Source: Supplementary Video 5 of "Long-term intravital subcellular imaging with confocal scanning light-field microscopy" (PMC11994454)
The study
The authors add line-confocal illumination, synchronized with the camera's rolling shutter, to scanning light-field microscopy (sLFM). They test the resulting method, csLFM, in living mice, zebrafish and Drosophila.

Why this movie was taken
It compares methods for recording neurons in the cortex (layer 2/3) of an awake, head-fixed Ai148D mouse with a cranial window. Green is the genetically encoded calcium indicator GCaMP6f (brighter when calcium rises). Volumes were taken at 20 per second, centred about 150 µm below the brain surface and covering about 60 µm in depth. The movie opens on a time-averaged 3D volume with a boxed subregion (bar 100 µm). The closing layout has csLFM above and sLFM below (bar 200 µm), with arrows 1-5 and matching numbered ΔF/F traces (bars 100 s, 200%); a dashed line crosses the traces. The methods were recorded as separate time-lapses of the same region, so the two clocks (Time1, Time2) are not simultaneous. Printed playback speed there is ×7.88. Whether intermediate sections also show unscanned confocal light-field (cLFM) data is unsure.

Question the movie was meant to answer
How do the images and calcium traces of the same region compare between the imaging methods?

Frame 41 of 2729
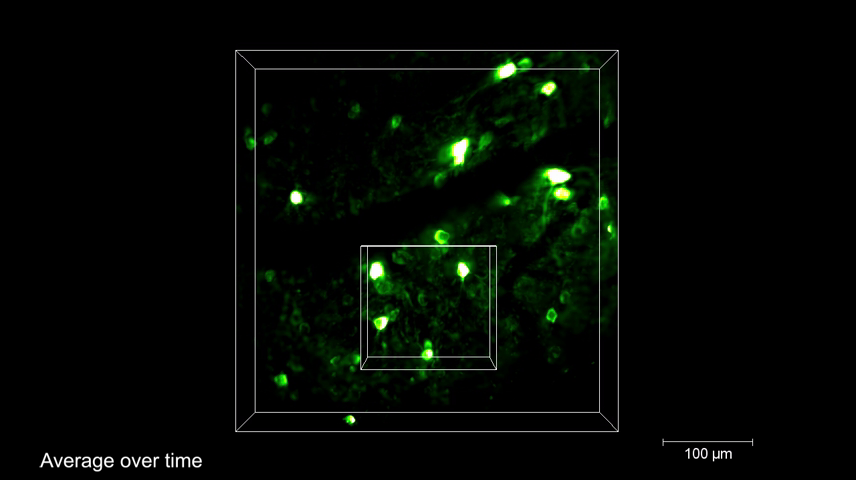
The system is the layer 2/3 network of an awake mouse's cortex, where neuronal cell bodies sit in neuropil, a dense felt of dendrites and axons. When one of these neurons fires, voltage-gated channels let calcium into the cell. GCaMP6f binds it and brightens within tens of milliseconds, then fades over some hundreds of milliseconds as pumps and buffers clear the calcium, so the reporter follows spiking indirectly and blurs fast bursts. The experiment will ask how faithfully each method separates one soma's transients from light arising in the neuropil and out-of-focus cells.

This volume is averaged over time, so it shows where the reporter sits and its mean brightness, not who is firing. Several somata appear as rings around a dark centre, as expected when GCaMP6f stays in the cytoplasm and out of the nucleus. A few are bright throughout, some with short processes leaving the soma. They may be more active, express more reporter, or have reporter in the nucleus; display saturation could also hide a dark centre, and an average cannot separate these. Fine neurites thread the boxed region. The dark band crossing the tissue is probably a blood vessel or its shadow, since it lacks labelled cells and neuropil.

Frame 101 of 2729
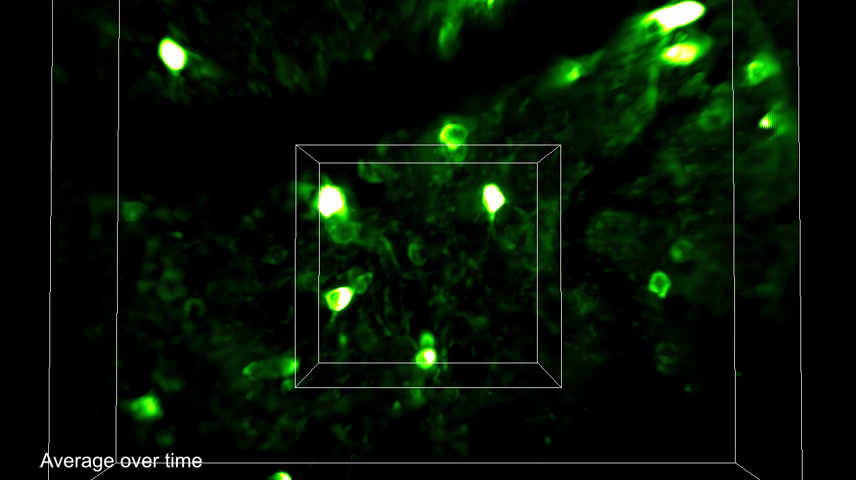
The neurons do not change here: this is still the time average, and the view simply moves in on the boxed neuropil, so no cell is brightening or firing.

Closer in, the anatomy that will shape the calcium signals is easier to read. One bright soma in the box tapers into a thin process, which the average cannot identify as dendrite or axon. In layer 2/3 pyramidal cells generally, the apical dendrite climbs toward the brain surface, roughly along the line of sight if we are looking down, so a process lying in this plane is more likely a basal or oblique dendrite, or an axon.

Beside another bright soma in the box sits a dim, ring-shaped one, with faint neurites threading between cells. If the bright cell's light spread into its neighbour, the dim neuron would appear to share its transients, a false correlation that sharper optical sectioning should reduce.

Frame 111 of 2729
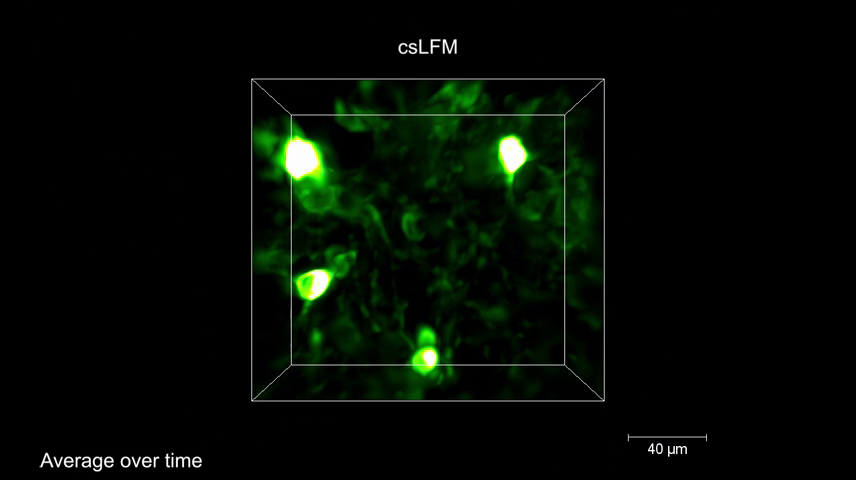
The neurons are still a time average, so nothing fires here. Isolating the csLFM subvolume, with its 40 µm bar, lets us judge the cells by size. The less saturated somata are roughly 10-15 µm across, as expected for layer 2/3 neurons; the brightest look larger, probably because the display saturates.

The bright soma with a dim partner on the left has a darker, off-centre interior, probably a nucleus that excludes GCaMP6f, so high brightness need not mean a reporter-filled nucleus. Three bright somata have a dim body close beside them in this view, making these pairs the hardest test of signal separation, although overlap in depth may make them look closer than they are.

Only four somata dominate a volume well over 100 µm wide, though cortex of this size generally holds many more neurons. The rest probably sit near resting calcium, where GCaMP6f is dim, or lack reporter; Ai148D mice need Cre to express it. The average cannot tell these apart.

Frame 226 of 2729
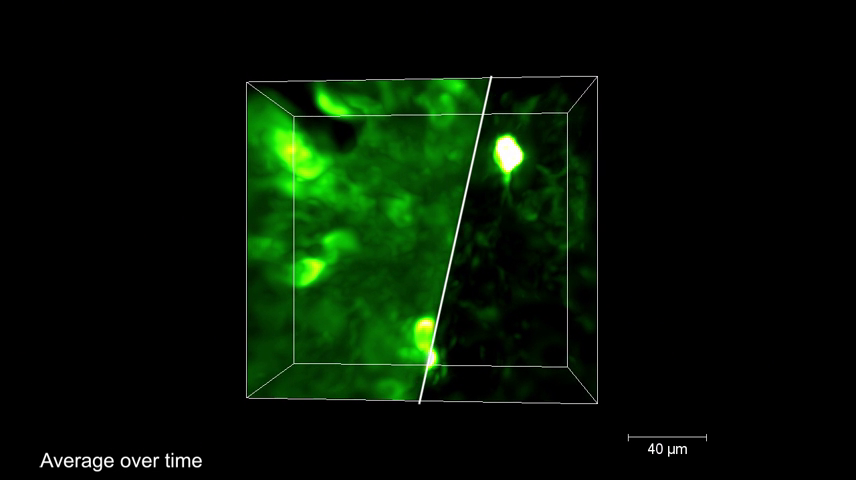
These are the same neurons, still averaged over time, so no firing is shown. As the view rocks and a second, unlabelled reconstruction (probably sLFM) wipes across, what changes is how much light from the surrounding tissue mixes with each cell's own. GCaMP6f fills neuropil and cells above and below the volume. With the second method, a haze covers most of the formerly dark spaces between cells and hides the fine neurites and the ring-shaped dim soma, most likely because fluorescence from other depths is not rejected.

The close pairs show the cost: the upper-left neuron runs into its ring-shaped partner, while the middle-left pair stays as two lobes joined by blur. In the lowest pair, the partner that looked dim now looks bright. Added background or display scaling could do this, but the recordings were separate, so its activity may also have differed.

A dark, rounded gap beside the upper-left soma, roughly 20 µm across, persists in both, so it is probably real unlabelled anatomy, perhaps a small vessel.

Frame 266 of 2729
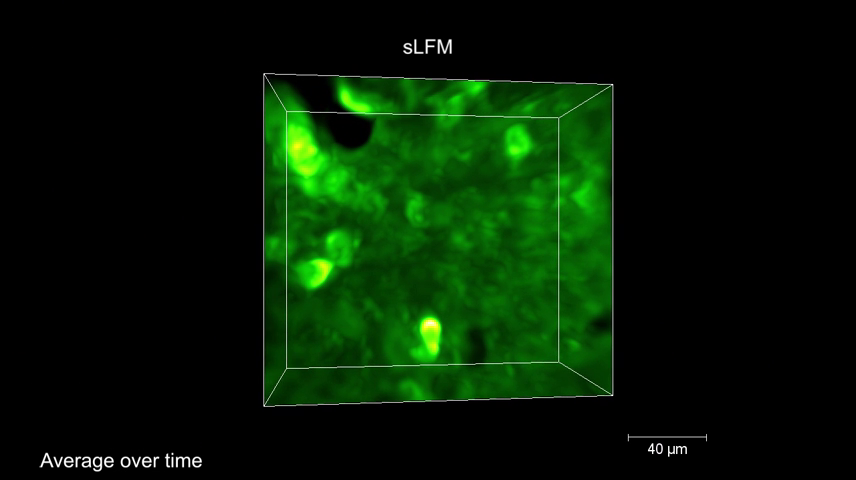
The neurons are still a time average, so no firing is shown; the label now confirms that the second reconstruction is sLFM. The most telling cell is the upper-right soma. In csLFM it was saturated throughout with a process leaving it, but here it is a modest ring around a darker centre. This suggests GCaMP6f is excluded from its nucleus, and that saturation hid this before. The thin process is barely traceable against the neuropil haze. Its lower brightness could reflect display scaling or less activity during the separate sLFM recording.

As the view turns face-on, the dim partner in the middle-left pair reappears as a ring beside its bright neighbour. The somata look broader in oblique views, so much of the merging probably comes from blur in depth.

The dark gap near the upper-left soma now continues toward the volume's corner, which favours a vessel over a single unlabelled cell.

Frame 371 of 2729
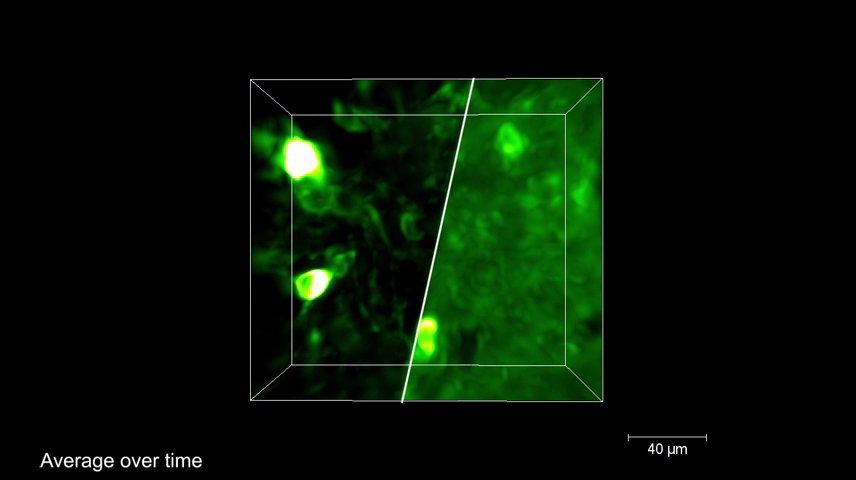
The neurons are still a time average, so nothing fires. As an unlabelled reconstruction, probably csLFM again since it shows the same saturated somata and dark gaps, sweeps back over the left side, the cells emerge from the neuropil light. Below the upper-left neuron, what looked like a diffuse patch resolves into a thin ring, as expected for a weakly fluorescent soma with GCaMP6f in its cytoplasm. A curved neurite and a crescent-shaped profile, perhaps part of another soma, also stand out near the middle.

The presumed vessel adds a caution about the haze. Seen face-on in sLFM, its gap stayed nearly black, so light from other depths does not spread evenly everywhere; some of the haze is probably genuine local neuropil signal, or a vessel running through depth shades the tissue there. The bright arc along the gap becomes faint, so it may largely be blur from a cell at another depth, although different activity or scaling could contribute.

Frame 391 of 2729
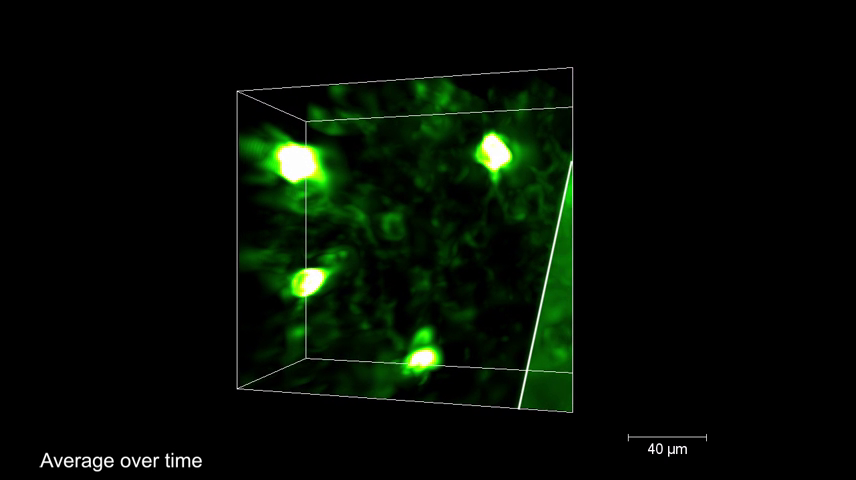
The neurons are still a time average, so no firing is shown. As the sweep, probably csLFM, uncovers the right side, the upper-right neuron regains its saturated soma and the process leaving it. About 10 µm from the soma, that process seems to fork into two fine branches. A taper and fork this close to the cell favour a dendrite, weakening the axon option, although a second neurite crossing in projection could mimic a branch. To its right, a faint branched profile also emerges from the haze and may be another cell's neurites.

The lowest pair reverses its order of brightness: in sLFM the upper partner was the slightly brighter lobe, but here the lower neuron is saturated and the partner much dimmer. A shared brightness setting, uniform background or simple blur between the two could reduce their difference but would not easily reverse it, so different activity in the separate recordings, or light from a cell at another depth, is more likely.

Near the middle, the crescent closes into a ring roughly 10 µm across as the view turns, strengthening its reading as a dim soma.

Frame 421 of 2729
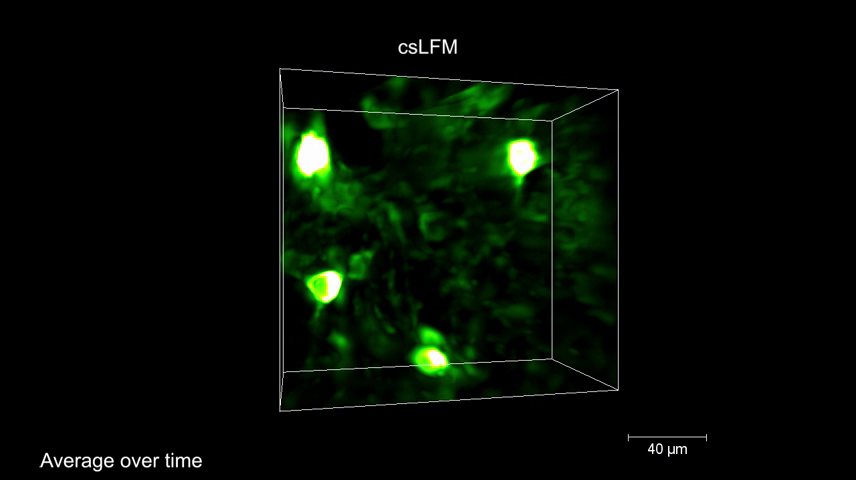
The neurons are still a time average, so no firing is shown; the label confirms that this reconstruction is csLFM, and the turning view tells us how the cells sit in depth. The middle-left neuron gains most: its soma, mostly saturated before, now shows a dimmer, off-centre interior inside a bright, one-sided rim, supporting a nucleus that excludes GCaMP6f. Its roughly triangular outline and the process tapering from its lower side would suit a pyramidal cell, but Cre-defined identity is not given.

A dark gap now separates this neuron from its dim, ring-like partner, so some of their apparent contact came from viewing angle and depth blur. The lowest pair stays in contact, making it the harder case for separating calcium signals.

The central ring opens back into a crescent, so it remains only a probable soma. The upper-right neuron's fork also fades with angle, leaving branching unproven.

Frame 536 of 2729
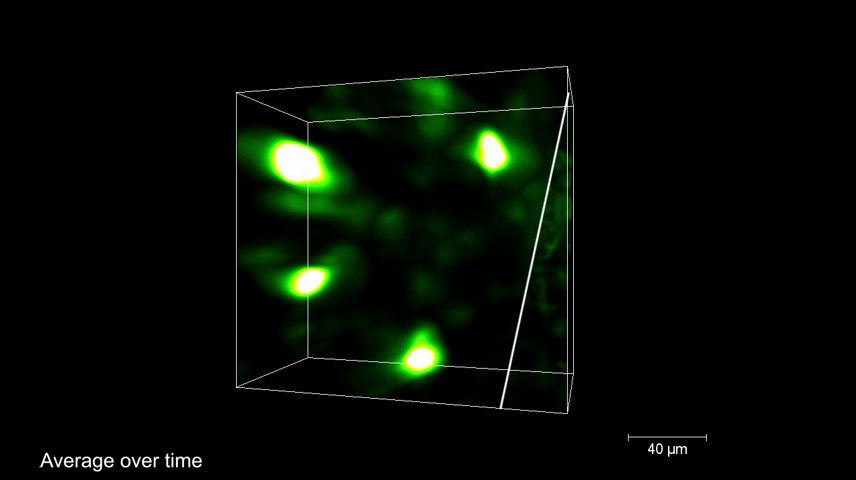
The neurons are still a time average, so nothing fires. What disappears is their fine anatomy, as a third, unlabelled reconstruction (probably unscanned confocal light-field, cLFM) replaces csLFM almost everywhere. The middle-left neuron loses its dim, probably nuclear interior and becomes a solid oval, its neighbour's ring becomes a smear, and the process below the upper-right soma vanishes. Unlike in sLFM, little haze fills the spaces between cells, so the main loss is probably resolution: light from thin neurites and cytoplasmic rims is spread until it fades or fills the nucleus.

That spread still mixes cells. The lowest pair becomes a bright soma with a dim cap and no clear boundary, and somata stretch in oblique view, suggesting strong blur along depth. The partner remains dimmer, as in csLFM, so its sLFM brightness may reflect background or activity specific to that recording.

The presumed vessel no longer stands out because surrounding neuropil is also dark; here, darkness cannot be read as unlabelled tissue.

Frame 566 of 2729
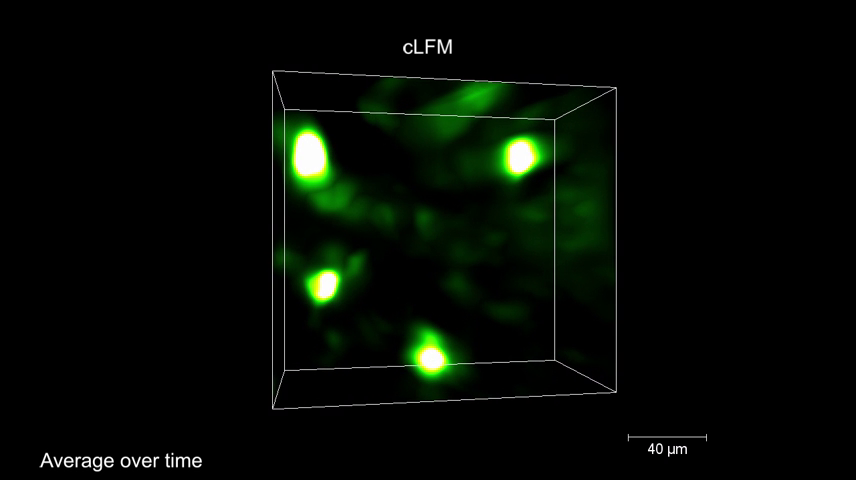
The neurons are still a time average, so nothing fires; the label confirms the third reconstruction as cLFM, and the turning view shows which anatomy it loses. The bright somata change shape with angle: the upper-left neuron goes from a slanted oval to an upright one, and the upper-right soma becomes rounder. This supports blur along depth rather than truly elongated cell bodies.

Depth blur is not the whole loss. Even when the volume passes face-on, the middle-left neuron shows no dim nuclear interior and the upper-right soma shows no process, so lateral detail is probably lost too, although saturation may also hide the nucleus. The middle-left neuron's neighbour, which I called a smear, separates slightly into a small slanted profile but never regains its ring.

Bright, isolated somata could still give usable calcium traces here, whereas dim neighbours and thin neurites would be harder to assign.

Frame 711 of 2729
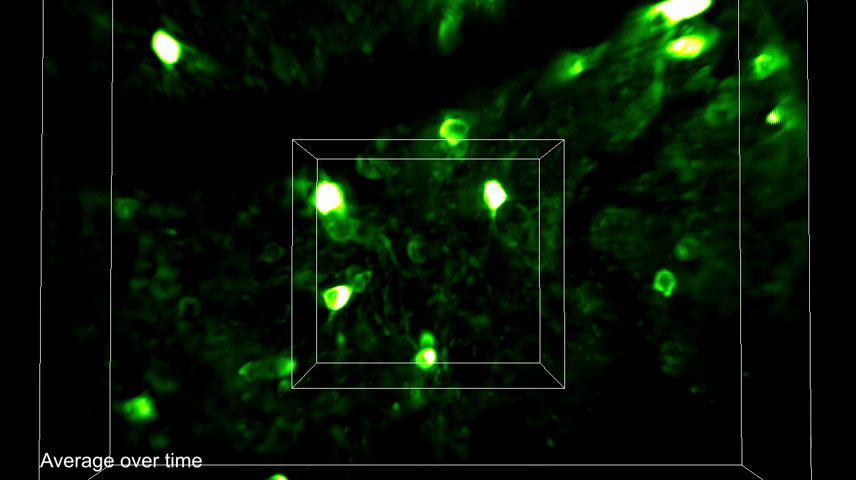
The neurons are still a time average, so nothing fires. As a sweep, probably csLFM, replaces cLFM and the view then widens, we recover the cells' fine structure and their setting. The middle-left neuron regains its dim, probably nuclear interior and its ring-like partner, and the process below the upper-right soma returns. The central profile closes into a ring obliquely and reopens to a crescent face-on, so its shape depends on angle.

Just outside the box, along the dark band, a neuron shows a clear cytoplasmic ring. It lies near where cLFM showed a broad streak at the subvolume's top edge, so part of that streak was probably this cell's light spread in depth.

The dark gap beside the upper-left neuron appears to open toward the band, so it may be a branch of the same presumed vessel. Labelled somata are sparse and unequal throughout, so the four bright cells inside the box are not exceptional, though differences in expression and activity remain inseparable.

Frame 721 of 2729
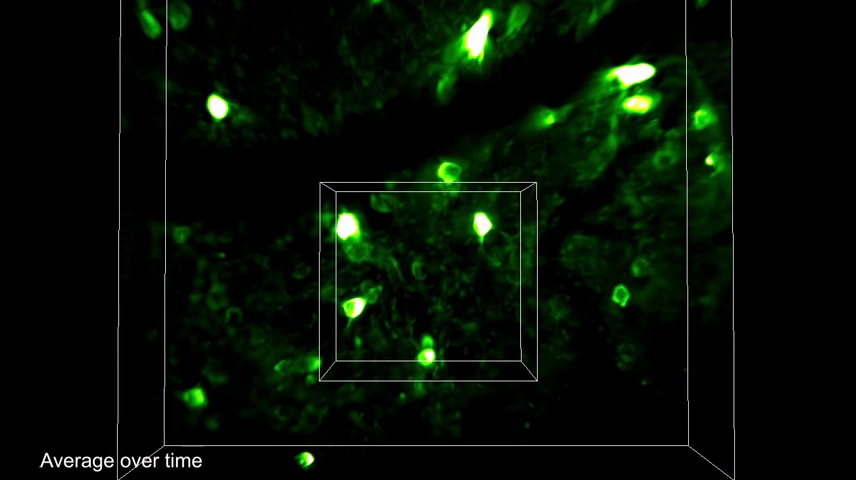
The neurons are still a time average, so nothing fires. The steadily widening view adds the tissue around the box, probably in csLFM.

Neuropil and labelled somata now show on both sides of the dark band, so it interrupts a continuous sheet of cortex rather than marking its edge. The band is several soma widths across. That supports a vessel reading, and more specifically the shadow of a larger surface vessel, since haemoglobin absorbs both excitation light and GCaMP6f emission. Neurons may therefore lie unseen beneath it.

To the right of the box, a neuron forms a crisp ring, as expected for nuclear exclusion of GCaMP6f. The faint oval beside it is two to three times wider, so it is probably a neuropil patch or defocused cells rather than one soma. Bright neurons flanking the band look stretched in different directions, which may reflect residual blur as much as true cell shape.

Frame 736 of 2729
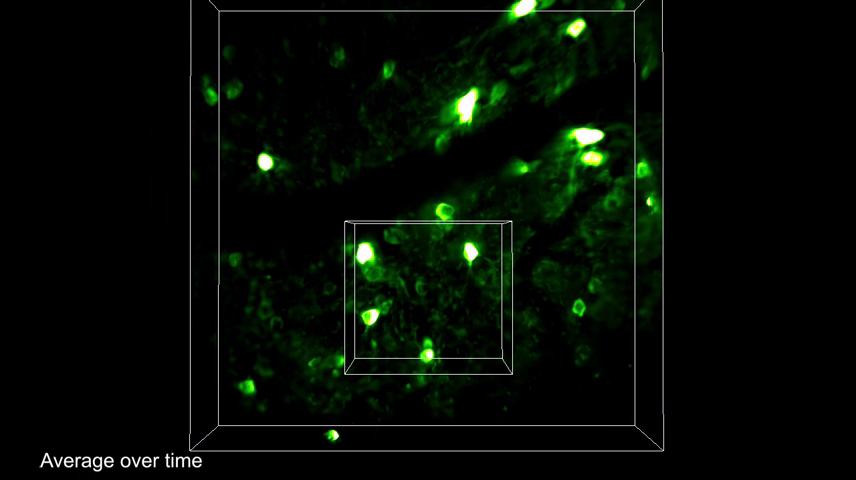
The neurons are still a time average, so no firing is shown; their relative brightness stays the same as the view widens to a field nearly three times the box's width.

The dark band now runs from one side of the volume to the other, broad beyond the box's upper-left neuron and narrower where it passes the bright pair. A continuous, tapering path fits a surface vessel's shadow better than a local patch of unlabelled cortex, though without a vascular label this remains an inference. A thinner dark strip runs roughly parallel to it between the box and the bright pair, possibly a smaller vessel.

More somata appear across the band, two bright and several dim, so strong labelling or activity is not confined to one side. Neuropil signal is uneven, though, and fades toward the lower-right corner. Sparser labelled neurites, vessel shading or weaker illumination could explain that, so mean brightness should not be compared across the field as activity.

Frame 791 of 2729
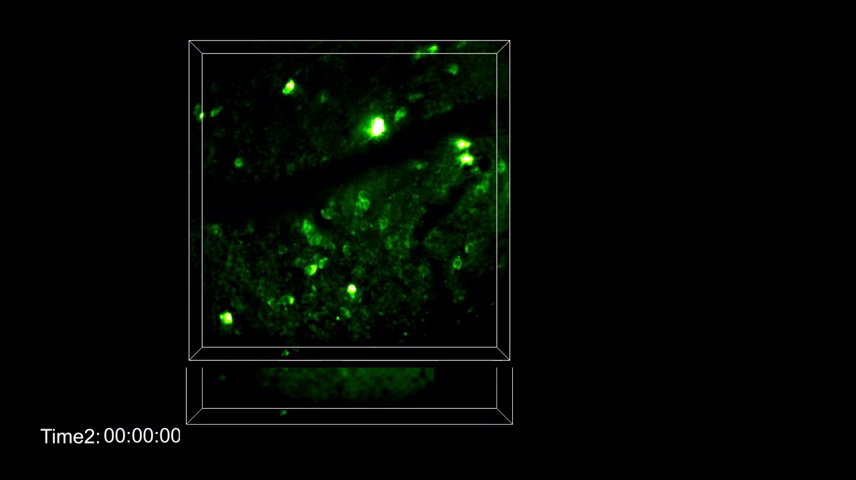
The neurons now appear at one moment rather than as a time average, giving the first hint of which carry raised calcium. The clock stays at Time2 00:00:00, so the fading is a change of view, not GCaMP6f decay.

The cells change in opposite directions. A barely visible soma across the dark band becomes bright, probably catching a calcium transient that averaging had diluted. The solitary bright soma to its left and the upper-right neuron of the former box become dim, the latter a faint ring, so their high averages probably came from activity at other times. Uniform rescaling cannot do both, though the average may come from a different recording. Neuropil looks brighter and grainier, which could be display scaling and single-volume noise. The large neuron by the band and the bright pair stay strong, from ongoing activity or high resting fluorescence. The dark bands keep their places, supporting fixed anatomy, probably vessels.

Below this volume, which is probably csLFM, the edge of a second and hazier volume begins to appear. It is probably the sLFM recording, and its dim, even glow is what unrejected neuropil light would give.

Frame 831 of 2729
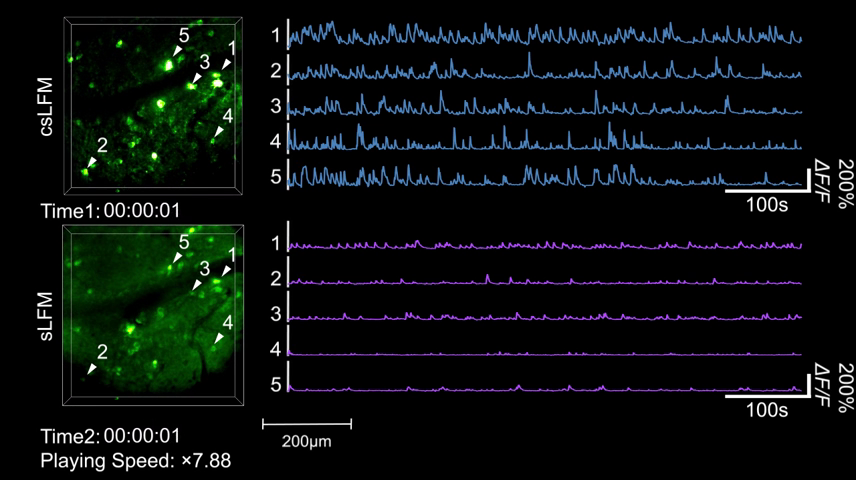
Individual neurons now fire, and some load with calcium within about one second of recording. In csLFM, the upper-right neuron of the former box goes from a faint ring to a saturated soma, supporting the earlier reading that its high average came from intermittent activity. Neuron 3, barely visible before, also lights up. Both rises fit spike-driven calcium entry, since uniform rescaling would not pick out single cells. In sLFM a different cell, probably the box's upper-left neuron, is brightest, as expected if the recordings are separate.

The traces summarise roughly ten minutes. In csLFM, neuron 1 is active almost continuously, while 4 and 5 quieten late, perhaps through a change in the animal's state. Many csLFM transients exceed 100%; sLFM ones are mostly far smaller, and neuron 4 is nearly flat. Neuropil haze raises baseline F and so shrinks ΔF/F, the likeliest reason all five drop together. Because activity may differ between sessions, individual events cannot be matched.

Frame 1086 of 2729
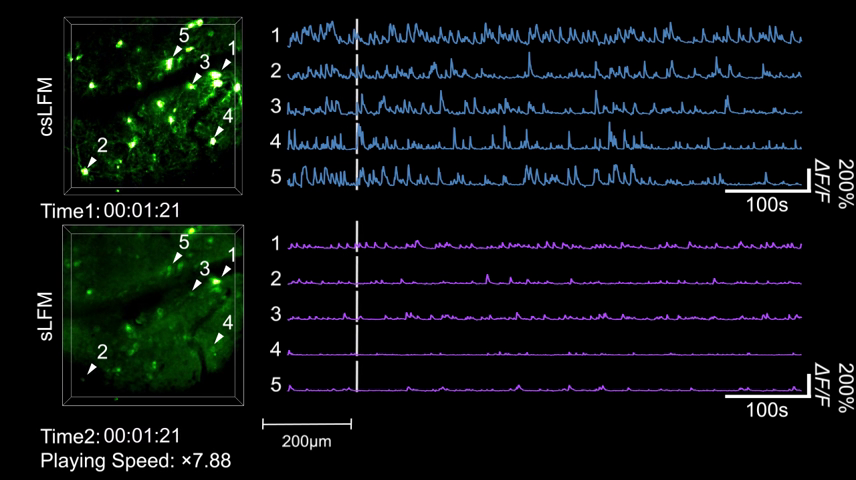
By 81 seconds the csLFM population is entering another shared burst, after earlier ones near 7-9, 18 and 62 seconds. In each, many somata brighten together, star-shaped arbors around central cells and the solitary soma come up, and the glow fades within seconds. Between them the network is sparse; neuron 4 is almost invisible at 28 seconds, lights up at 42, and brightens again now with neuron 3 and a cell at the volume's right edge, as the cursor meets sharp rises in both traces.

The neurites' repeated rise and fall is consistent with calcium entering dendrites through back-propagating spikes and synaptic inputs, and axons during spikes. A shared drive, perhaps arousal or movement, could recruit the cells. They stay within about 1 µm sideways, so lateral brain motion is not the cause; a small depth shift remains possible. Not every cell follows: near 69 seconds neuron 1 is dim while its close neighbour is saturated.

In the separate sLFM recording, neuron 5 and several other cells flare at 3 seconds, neuron 5 again at 54 and neuron 3 at 67; these have dimmed by now while neuron 1 is bright. Somatic activity is detectable, but no comparable neurite network emerges from the haze. Different activity may contribute alongside poorer background rejection.

